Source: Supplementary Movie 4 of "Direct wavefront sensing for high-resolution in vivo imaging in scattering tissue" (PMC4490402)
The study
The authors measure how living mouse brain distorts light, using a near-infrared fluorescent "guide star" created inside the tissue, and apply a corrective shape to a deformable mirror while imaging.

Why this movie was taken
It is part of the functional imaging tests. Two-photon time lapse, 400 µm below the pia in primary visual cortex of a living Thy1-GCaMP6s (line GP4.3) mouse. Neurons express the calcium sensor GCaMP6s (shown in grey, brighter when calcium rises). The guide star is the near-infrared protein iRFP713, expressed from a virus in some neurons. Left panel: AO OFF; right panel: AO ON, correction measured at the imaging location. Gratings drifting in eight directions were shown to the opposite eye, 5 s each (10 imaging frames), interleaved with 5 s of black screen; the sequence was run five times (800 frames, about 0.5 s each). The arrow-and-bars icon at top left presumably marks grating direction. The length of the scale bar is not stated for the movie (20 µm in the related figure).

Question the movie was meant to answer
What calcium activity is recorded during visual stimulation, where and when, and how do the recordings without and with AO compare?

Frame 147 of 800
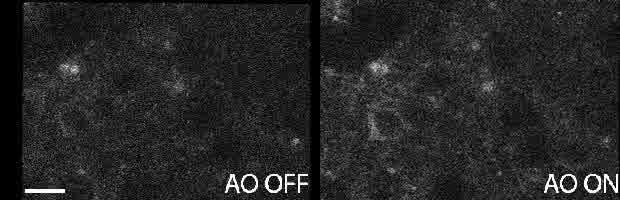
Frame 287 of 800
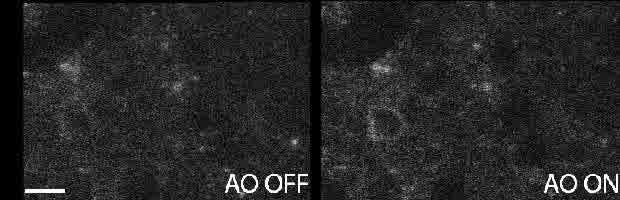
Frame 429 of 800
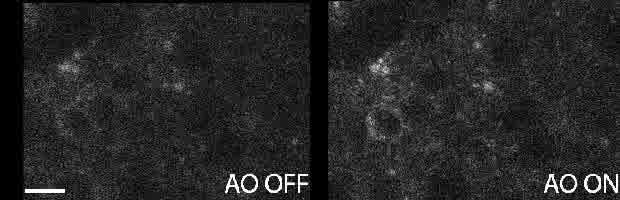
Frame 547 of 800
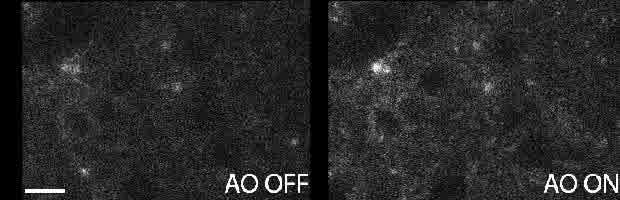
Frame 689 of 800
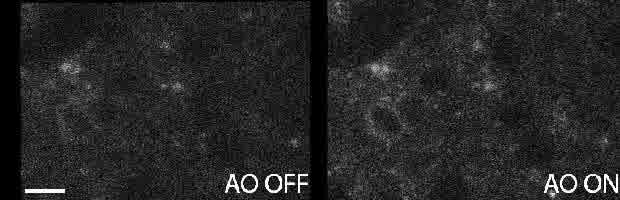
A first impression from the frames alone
A small process answers upward motion in all five sampled trials, but the soma it borders lights in only two. Frames 115, 274, 434, 593 and 753 all fall within upward gratings. In each, a compact, slightly elongated spot is bright at the same place. The ring of the adjoining soma is plain only at 274 and 753. The spot is also bright during the first leftward grating (frames 15 and 21), where it shows without AO too. If the spot is a dendrite of that soma, reliable local calcium entry (NMDA receptor or dendritic spike) without somatic firing would mean a tuned input that only sometimes crosses spike threshold. It could equally be an unrelated axon or apical dendrite passing by. The notes treat the soma and the spots separately and never compare their reliability.

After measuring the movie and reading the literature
Bright spot beside cell probably belongs to another
A tiny bright spot that seemed to answer upward motion more reliably than the cell it touches in fact brightened for nearly every direction, did not stand out in 11 of that cell's 15 active moments, and flickered with another spot about 21 µm away, so it is probably a fibre of a different neuron.

The decisive test, tracing the spot through a z-stack, cannot be run on this single plane. What follows is functional evidence about one spot and one soma.

The reader saw a small bright process light in five upward trials while the adjoining soma (B) lit in two. With AO on, that holds: the spot brightens in 5 of 5, and soma B is clear in 2 and weak in a third. Some of soma B's variation may be focal drift, since its outline changes from a triangle to a ring.

The link to upward motion does not hold. The spot responds in 38 of 40 stimulus blocks and soma B in 14. The count is generous: the same rule fires in 10 of 40 dark blocks, and soma C's rim bleeds in during down-right gratings. After surround subtraction upward is not preferred (p=0.20 ON, 0.56 OFF), whereas up-right is in both recordings.

Is the spot soma B's dendrite? In 15 soma events, B's own two proximal processes brighten in 15. The spot fails to rise above its immediate ring in 11, including all three in the dark. The four exceptions fall during gratings, when the spot responds anyway. Against this, the raw spot signal does rise slightly in the dark events (2.0 to 3.7 noise units), and in AO-OFF dark frames a correlation of 0.36 with B survives ring subtraction. The ring rises as much or more, so I infer bleed from B's rim. With direction means and surround removed, spot and B share no trial-to-trial variability (-0.02 ON, -0.08 OFF; 0.33 and 0.16 before surround removal).

The spot does share variability with another spot about 21 µm away, in both recordings: 0.52 and 0.65, above all 119 whole-trial permutations. One neurite crossing the plane twice, or two with shared input, would do this; which is untested, as is bouton versus dendrite. Soma C, which the spot also touches, is less firmly excluded, because its rim overlaps the spot.

Broadly responding spots are common here (18 of 48) and in Movie 5 (15 of 53), but absent in Movie 6 (0 of 26), so I claim no general rule.

The source figure shows this spot without plotting it, and plots other broad responders; the supplement text has nothing on this experiment beyond settings. The nearest paper, PMC5519560, already reports neuropil more reliable than neighbouring somata, partly in this mouse line.

Verdict: sighting partly right, direction claim a sampling effect, dendritic-spike reading not supported; a neurite of another neuron is about 85% likely.

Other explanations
1. Dendrite of soma B with local NMDA or dendritic-spike events: about 4%. FOR: it adjoins B; some residual dark correlation in AO-OFF (0.36). AGAINST: no local excess in 3 of 3 dark soma events while B's other processes light; coupling to a spot 21 µm away.
2. Dendrite or rim of soma C: about 6%. FOR: it overlaps C's lower edge; residual noise correlation 0.13 ON, 0.04 OFF (0.34 and 0.26 before surround removal). AGAINST: C answers mainly down-right, where no discrete spot stands out of the rim, while the spot prefers up-right, when C is silent. Rim overlap makes this test weak.
3. Neuropil or global brightness only: about 5%. FOR: raw correlation with surround 0.76 ON, 0.72 OFF. AGAINST: after surround subtraction it keeps an up-right preference in both recordings; the surround is nearly flat across directions.
4. Focal drift altering soma B's visibility: plausible as an addition. Early B looks triangular with two processes in plane, later a ring. It could hide soma responses in some trials, so the 2 to 3 of 5 count is not a pure firing count.

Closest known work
PMC5519560 (opened, passages read), nearest: in mouse V1, including two Thy1-GCaMP6s 4.3 mice, neuropil patches answer gratings more reliably than neighbouring somata. Same: reliability contrast beside a soma. Differs: bulk patches in L2/3, not one resolved spot. Left as new: only that one resolved spot in one field shows it.
PMC6974354 (opened, passages read): V1 layer 5 apical dendrites are highly coupled to the soma; almost all tuft events are also seen in the soma. Differs: apical dendrites, sparse labelling.
PMC4490402 (opened, source): broadly and narrowly responding spots from these movies.
PMC6664352 and PMC12121936 (search openings only): review of compartment calcium signals; toolbox for grouping subcellular ROIs from the same neuron.

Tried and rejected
Upward selectivity: rejected by within-trial label permutation. Spot amplitude predicting soma B: block residual correlation 0.03 (p=0.88) ON, -0.12 (p=0.45) OFF; 0.14 and 0.12 with another normalisation. Lags of -4 to +4 kept frames: highest ON value 0.15, at one end. A fixed 3-px ROI with stricter regression gave lower partner correlations, 0.35 and 0.37, still the best far spot in each recording. The claim that reliable broad spots are general was narrowed: Movie 6 has none. First registration script failed, redone in a check. Morphology, ICG and confocal movies not opened.

